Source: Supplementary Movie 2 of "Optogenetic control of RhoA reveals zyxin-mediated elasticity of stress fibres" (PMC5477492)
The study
The authors use light to switch on the small GTPase RhoA in a chosen part of a cell, and combine this with live imaging, traction force microscopy and physical modelling to study how actomyosin forces are generated and transmitted. Light (405 nm) makes a membrane-anchored LOVpep bind a cytosolic protein carrying the catalytic DH domain of LARG, a RhoA-specific activator, bringing it to the plasma membrane; removing the light stops further recruitment.

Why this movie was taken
It is part of the basic testing of the tool. One NIH 3T3 mouse fibroblast, with no drug treatment, expresses the optogenetic probe and mApple-Actin (shown in greyscale; brighter means more labelled actin). Single panel, confocal imaging, one frame every 20 s for about 45 min: by the standard protocol, about 15 min before activation, 15 min with light pulsed before each image, and 15 min after. A white box marks the activated area. Clock in min:s; scale bar 15 µm.

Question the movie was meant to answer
Does local RhoA activation affect the amount or organisation of actin, and if so where, when, and what happens after the light is turned off?

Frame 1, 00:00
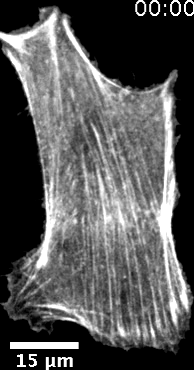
This fibroblast is held in shape by a balance between contractile actomyosin and the adhesions that anchor it to the substrate. Stress fibres are bundles of actin filaments crosslinked by proteins such as α-actinin and pulled on by myosin II, and their ends usually insert into focal adhesions. RhoA sets much of this activity: in fibroblasts generally, it drives formins to polymerise actin and ROCK to raise myosin light-chain phosphorylation. The experiment will bring LARG's DH domain to the membrane in one region, asking whether local RhoA activation adds or rearranges actin there, and whether the change outlasts the light.

No activation box is shown yet, but the cell is not uniform: a transverse band of extra actin crosses the central stress fibres at its waist, level with an inward kink in both lateral edges, as if this zone were contracting or had recently done so. Thick bundles line the inward-curving edges between protruding corners, the shape expected when tension pulls on an edge held at a few adhesive points. Thinner, roughly parallel fibres run along the long axis and end in brighter tips near the lower margin, probably at focal adhesions. Ruffled, spiky fringes at the lower corners suggest some protrusion. The label reports actin, so myosin activity and tension are inferred.

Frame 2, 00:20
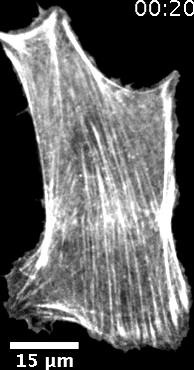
The resting fibroblast is remodelling its thin margin within 20 s while its load-bearing bundles hold still. Along the concave upper edge, small pointed actin projections outside the arc have changed shape and become more distinct, and the thin sheet at the neighbouring corner has broadened slightly. The arc itself, the thick lateral bundles and the long internal fibres keep their position and curvature, so there is no sign of a change in the balance between tension and adhesion.

The difference probably reflects how the actin is organised. In fibroblasts generally, filaments in ruffles and small spikes assemble and disassemble over seconds to tens of seconds, whereas crosslinked, anchored bundles keep their shape for minutes even as their subunits exchange. Protrusive activity is therefore not confined to the lower corners noted earlier. With no activation box shown, this edge flicker is part of the baseline, and a RhoA response will have to exceed it.

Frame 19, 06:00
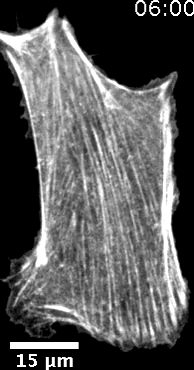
The resting fibroblast is losing the transverse actin band at its waist and seems to be relaxing slightly there. About half of the band's extra actin is gone by 02:00 and most by 03:00; by about 05:00 the waist has settled near the level of its surroundings, leaving the long fibres running through as distinct, continuous bundles. The left lateral bundle thins and its edge bows outward by roughly 1 µm, while the kink on the opposite side softens.

Uniform bleaching would not erase one band selectively. More likely, extra filaments there disassembled or dispersed as local contractility fell, letting the edges ease outward; a leftover from some earlier stimulation is possible but cannot be tested here. Meanwhile, a small actin-rich wedge builds where fibres meet the upper concave arc, probably a reinforced junction or adhesion. No activation box is shown, so the pre-light baseline includes drift in actin and shape over minutes, not just edge flicker.

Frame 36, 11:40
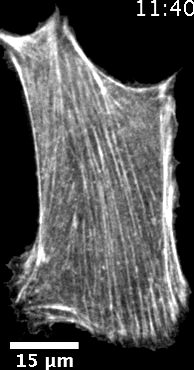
The resting fibroblast keeps its main stress fibres while rebuilding the places where bundles meet or anchor. The actin wedge under the upper concave arc spreads inward, briefly has a thin curved rim at about 09:40, then breaks up by 10:40 into a few thin fibres splaying from a compact bright node. My earlier reading of the whole wedge as a reinforced junction was therefore too strong: only the node lasts. The rest was probably a transient actin mesh, partly disassembled and partly bundled along lines of tension.

At the neighbouring corner, a thin sheet protrudes until about 09:40, then withdraws to leave a pointed spike, as when membrane retracts from an adhesive point. The bundle below it becomes looser and less dense at its upper end. The dense actin at the lower end of the opposite lateral bundle also shrinks as that edge's kink softens further, consistent with slow local relaxation, though force is not measured. With still no activation box, this turnover belongs to the baseline.

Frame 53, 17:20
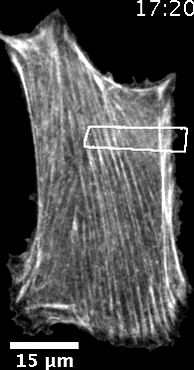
The fibroblast has entered the activation period, and its first response is a quick local rise in actin in and around the lit strip. The box, first shown at 15:20, crosses several central stress fibres, the mesh beside them and the lateral bundle. At 15:20 the mesh is still at baseline; by 15:40 it is already denser, and by 17:20 it has gained roughly a third relative to the rest of the cell, well beyond the fluctuations before light. Mesh between the box and the concave arc gains about a tenth, and the bundle is stronger as it crosses. This fits LARG recruitment raising RhoA activity, with formins adding filaments and myosin II drawing actin in, though neither is visible here. The spread could reflect diffusion of probe or active RhoA, or flow of actin.

The fibres keep their course. The inner strand of the bundle, just below the box, creeps inward by 0.3–0.4 µm, faster than its earlier drift, but the cell margin beside it has not clearly moved. Spikes lengthen along the arc, but they were already emerging at 15:20, so they cannot confidently be assigned to RhoA. The dense actin at the lower left lateral bundle faded before the light, continuing baseline remodelling.

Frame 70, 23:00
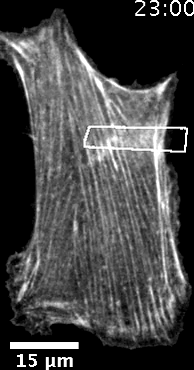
The fibroblast is now concentrating actin in the lit strip, pulling mesh and the nearby edge toward it: the first clear mechanical sign of local RhoA activation. Relative to the rest of the cell, the mesh inside the box reaches almost twice its pre-light density. The mesh toward the concave arc holds its earlier small gain; it looks dimmer only because the label is bleaching, so it is not being drained. The inner strand of the lateral bundle moves inward by about 1.4 µm since 17:20 and bends at box level; the adjacent margin follows, mostly after 20:00.

Actin outside the box moves as well. Mesh below it, up to about 12 µm away, streams toward the box at 0.3–0.4 µm/min, and until about 20:00 mesh above it moves the opposite way, also toward the box; the unlit side shows no such convergence. Flow therefore feeds the strip, as expected if myosin contracts there. With neighbouring mesh not depleted, new assembly or recruitment of actin from farther away probably contributes too. Central fibres hardly slide, but thicken into short, dense segments at the lower box border from about 18:20. The opposite edge is not drawn in and even bows slightly outward lower down, so this is local contraction rather than whole-cell collapse.

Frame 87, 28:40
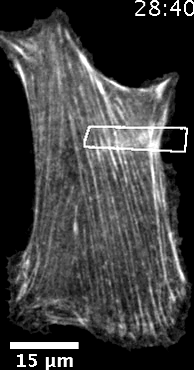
Under sustained activation, the fibroblast keeps contracting in the lit strip, and its actin is gathering toward the lateral bundle. The bundle creeps inward by roughly another 1 µm, more slowly as time passes (from nearly 0.3 to about 0.15 µm/min), and is now sharply kinked around a dense spot at the lower box border. Above the kink its strands splay apart, the outer one running obliquely to the upper corner. This is the shape expected of a cable pulled sideways between anchored ends. Mesh below the box still flows toward it at 0.3–0.4 µm/min, so myosin is probably still drawing the network together. Inside the box, actin rises little overall but becomes patchier and concentrates beside the bundle; assembly there could add to what flow delivers.

The dense segments on the central fibres look partly transient: those farthest from the lateral bundle fade into thinner strands, while others persist. The thin sheet just below the box stays outside the retreating bundle, and the opposite edge barely moves at box level, so contraction remains local. Actin at the lower left reorganises into loops, probably ordinary margin remodelling.

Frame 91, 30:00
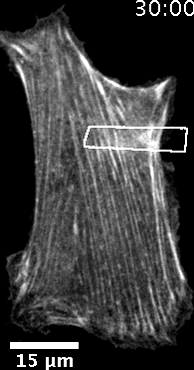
Near the planned end of activation, the fibroblast is still contracting, but slowly: the lateral bundle just below the box creeps inward at about 0.1 µm/min, less than half its fastest rate, and the margin moves by little more than it normally drifts. Actin inside the box is still condensing. The patchy mesh seen at 28:40 compacts over these 80 s into a dense wedge against the bundle, fused by 30:00 with the spot at the kink. The mesh's centre of density shifts outward by a few tenths of a micrometre while the bundle edges inward, so mesh and bundle are closing on each other and the bundle is not simply sweeping the mesh up. Myosin is probably pulling the two together, although new assembly beside the bundle could look the same.

Slowing movement with continuing compaction suggests that rising tension along the anchored cable is opposing the inward pull, without yet balancing it. The thin sheet outside the bundle just below the box shrinks to a small tab, perhaps dragged in or undergoing ordinary margin turnover. The central fibres remain continuous, so the response is still local.

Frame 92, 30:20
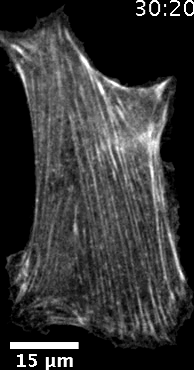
The fibroblast has just entered its recovery period: the activation box is gone, so further LARG recruitment should have stopped, but the cell still holds its contracted state. The lit edge stays drawn in and kinked, the dense actin wedge remains against the lateral bundle, and the central fibres keep their course. The spot at the kink looks softer only because the whole cell is dimmer in this one frame; relative to the rest of the cell, the gathered actin is unchanged. With the outline no longer covering it, the wedge's upper tip can be seen to reach to about the former border or just beyond, and a faint strand seems to link it to the short fibres under the concave arc. These may not be new.

Persistence over 20 s is expected. LOVpep must revert and release LARG; in another cell of this study, the recruited probe loses most of its local enrichment within about a minute. GAPs must then switch off RhoA, and phosphatase must dephosphorylate myosin, while crosslinked actin disassembles at its own pace. If continuing RhoA activity sustains the pull, the edge should later ease outward and the wedge disperse.

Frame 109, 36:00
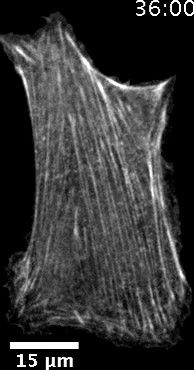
The fibroblast stops contracting soon after the light goes off and dismantles most of the actin it gathered, but hardly recovers its shape. The bundle's inward creep falls to its slow pre-light drift within about two minutes, and the streaming of mesh toward the former box ceases; just below the box, mesh then drifts gently back the other way. The enrichment is almost intact a minute into recovery, half lost by about 34:00, and down to roughly a quarter in the mesh and a third at the wedge by 36:00. The dense segments on the central fibres also thin. The concave arc gains actin relative to the cell, so bleaching cannot explain this selective loss. The mesh probably disassembles or disperses as LARG leaves the membrane and RhoA activity falls, so both pull and enrichment seem to need continuing input.

The lateral bundle remains kinked, with its splayed strands now distinct; its margin eases outward by no more than about 0.3 µm, and the inner strand below the former box not at all. My expectation that edge and wedge would recover together therefore holds only for the actin so far. Crosslinking, adhesions or residual tension may hold the bend. A small actin patch appears below the former box from about 33:00 and drifts away from it, so some actin may be carried outward as the strip relaxes.

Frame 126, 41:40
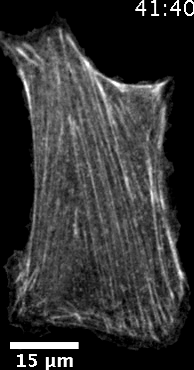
The fibroblast is now slowly undoing part of the bend in its contracted edge, minutes after most of the gathered actin was lost. The outer strand of the splayed lateral bundle turns more parallel to the cell's long axis: its lower end and the margin ease outward by about 0.4 µm (0.06–0.07 µm/min), while its upper end shifts slightly inward as the neighbouring corner spike shortens. The inner strand below the former box does not return, so the recovery is confined to the outer edge. The mesh is close to its final level by about 38:00; the last dense actin at the kink disperses by about 38:40, and a gap opens there between outer and inner strands, so crosslinks that held the bend may be letting go.

Contraction stopped soon after the light, so the slow shape change probably reflects a bundle that was remodelled at its new length, rather than strong continuing pull, though force is not measured. About 10 µm farther down the bundle, a dense patch bridges its strands from about 37:00, alongside thickened ends on neighbouring central fibres, where actin is drifting away from the former box. The short fibres under the concave arc thin, and the arc becomes more angular at its node, so tension evidently persists there. Recovery is still incomplete, and ongoing baseline remodelling could contribute.

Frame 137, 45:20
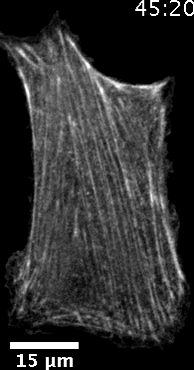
The fibroblast ends its recovery still partly deformed: the margin at the former box continues to ease outward, at roughly the same few hundredths of a micrometre per minute as before, but keeps a shallow bend. Overall it has regained only about a quarter of its displacement, and the inner strand below the box none. Actin does not rebuild as a wedge. The outer strand and the upper part of the inner strand fade, and faint mesh fills the gap between them by 45:20. The dense patch bridging the strands about 10 µm below the former kink persists, so crosslinked actin is now densest away from the lit zone.

The node under the concave arc stays compact until about 44:00, then spreads and dims as the arc rounds out, probably because the fibres pulling on it are being lost. Its angular shape was therefore temporary. Central stress fibres remain continuous. Overall, local RhoA activation gathered actin reversibly, mainly in the lit area, over minutes, whereas shape recovered more slowly and incompletely; baseline remodelling makes the exact endpoint uncertain in this single cell.

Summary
This fibroblast's shape depends on tension in anchored actin bundles, while finer mesh and thin margins turn over around them. Before activation (00:00 to about 15:00), the cell loses a transverse actin band at its waist, softens its lateral kinks and remodels its corners, but its main stress fibres persist.

The box is first shown at 15:20. RhoA activation should promote formin-driven assembly and, through ROCK, myosin contractility. Mesh in the lit strip is denser by 15:40, up by about a third at 17:20 and almost doubled relative to the rest of the cell by 23:00 and after. From about 17:20, mesh above and below streams toward the box, at 0.3–0.4 µm/min below it, and the lateral bundle bends inward, fastest at 20:00–23:00. By 30:00 actin has condensed into a wedge against the bundle, which has moved inward by 2.5–3 µm near the box, including some pre-light drift, and is still creeping; the opposite edge barely moves at box level.

The box is gone by 30:20. Inward creep and flow stop within about two minutes. The enrichment is halved by about 34:00, nears its final level by 38:00 and does not re-form. The margin regains only about a quarter of its displacement and keeps a shallow bend at 45:20. Assembly, myosin activity and force are inferred; only actin and shape are visible.

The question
Yes, with a clear local effect in this cell. RhoA activation increases and reorganises actin mainly in the lit strip, especially in the mesh between the central fibres and lateral bundle. The rise begins within 20 s of the first boxed frame, grows steeply to 23:00, then slowly to a peak at about 30:00; the unlit side stays nearly flat. Mesh just outside gains less. Central fibres thicken only in short segments and keep their course. After the light goes off, enrichment falls by half in about 3.5 min and is nearly gone by 38:00, so it is reversible; shape recovers incompletely. Converging flow shows that existing network is gathered, but the neighbouring mesh is not depleted, so new polymer or actin from farther away probably contributes as well. One cell, baseline drift, bleaching and no light-only control limit the inference.

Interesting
Before light, a transverse actin band fades over two to five minutes, comparable to the fading of the light-induced actin, and both lateral edges are kinked at its level, as the lit edge later is. It could be a spontaneous RhoA-driven contraction ending, or leftover stimulation. The fading is clear; its cause is speculative. A RhoA biosensor in dark-kept cells would test this.

Contraction stops soon after the light, and actin disperses within minutes, but the deformation stays. The bundle may have been remodelled and crosslinked in its new shape, or be held by adhesions or residual tension; corner retraction and baseline drift also contribute. I am confident of the order, less so of its mechanism. Simultaneous myosin imaging and traction microscopy, then ROCK inhibition or laser cutting of the bent bundle, would help separate these.

Actin gathers unevenly within the lit area: the wedge forms beside the lateral bundle, while central fibres change modestly. The mesh outside the box flows but the central fibres hardly slide, so mesh may be more easily rearranged than anchored fibres, although the probe may also be uneven. In another cell of this study, labelled myosin light chain forms a band across much of the lit strip, so the wedge probably depends on this cell's architecture. Moving the box, imaging the probe, and tracking photoactivated actin with formin or myosin inhibition would separate these.

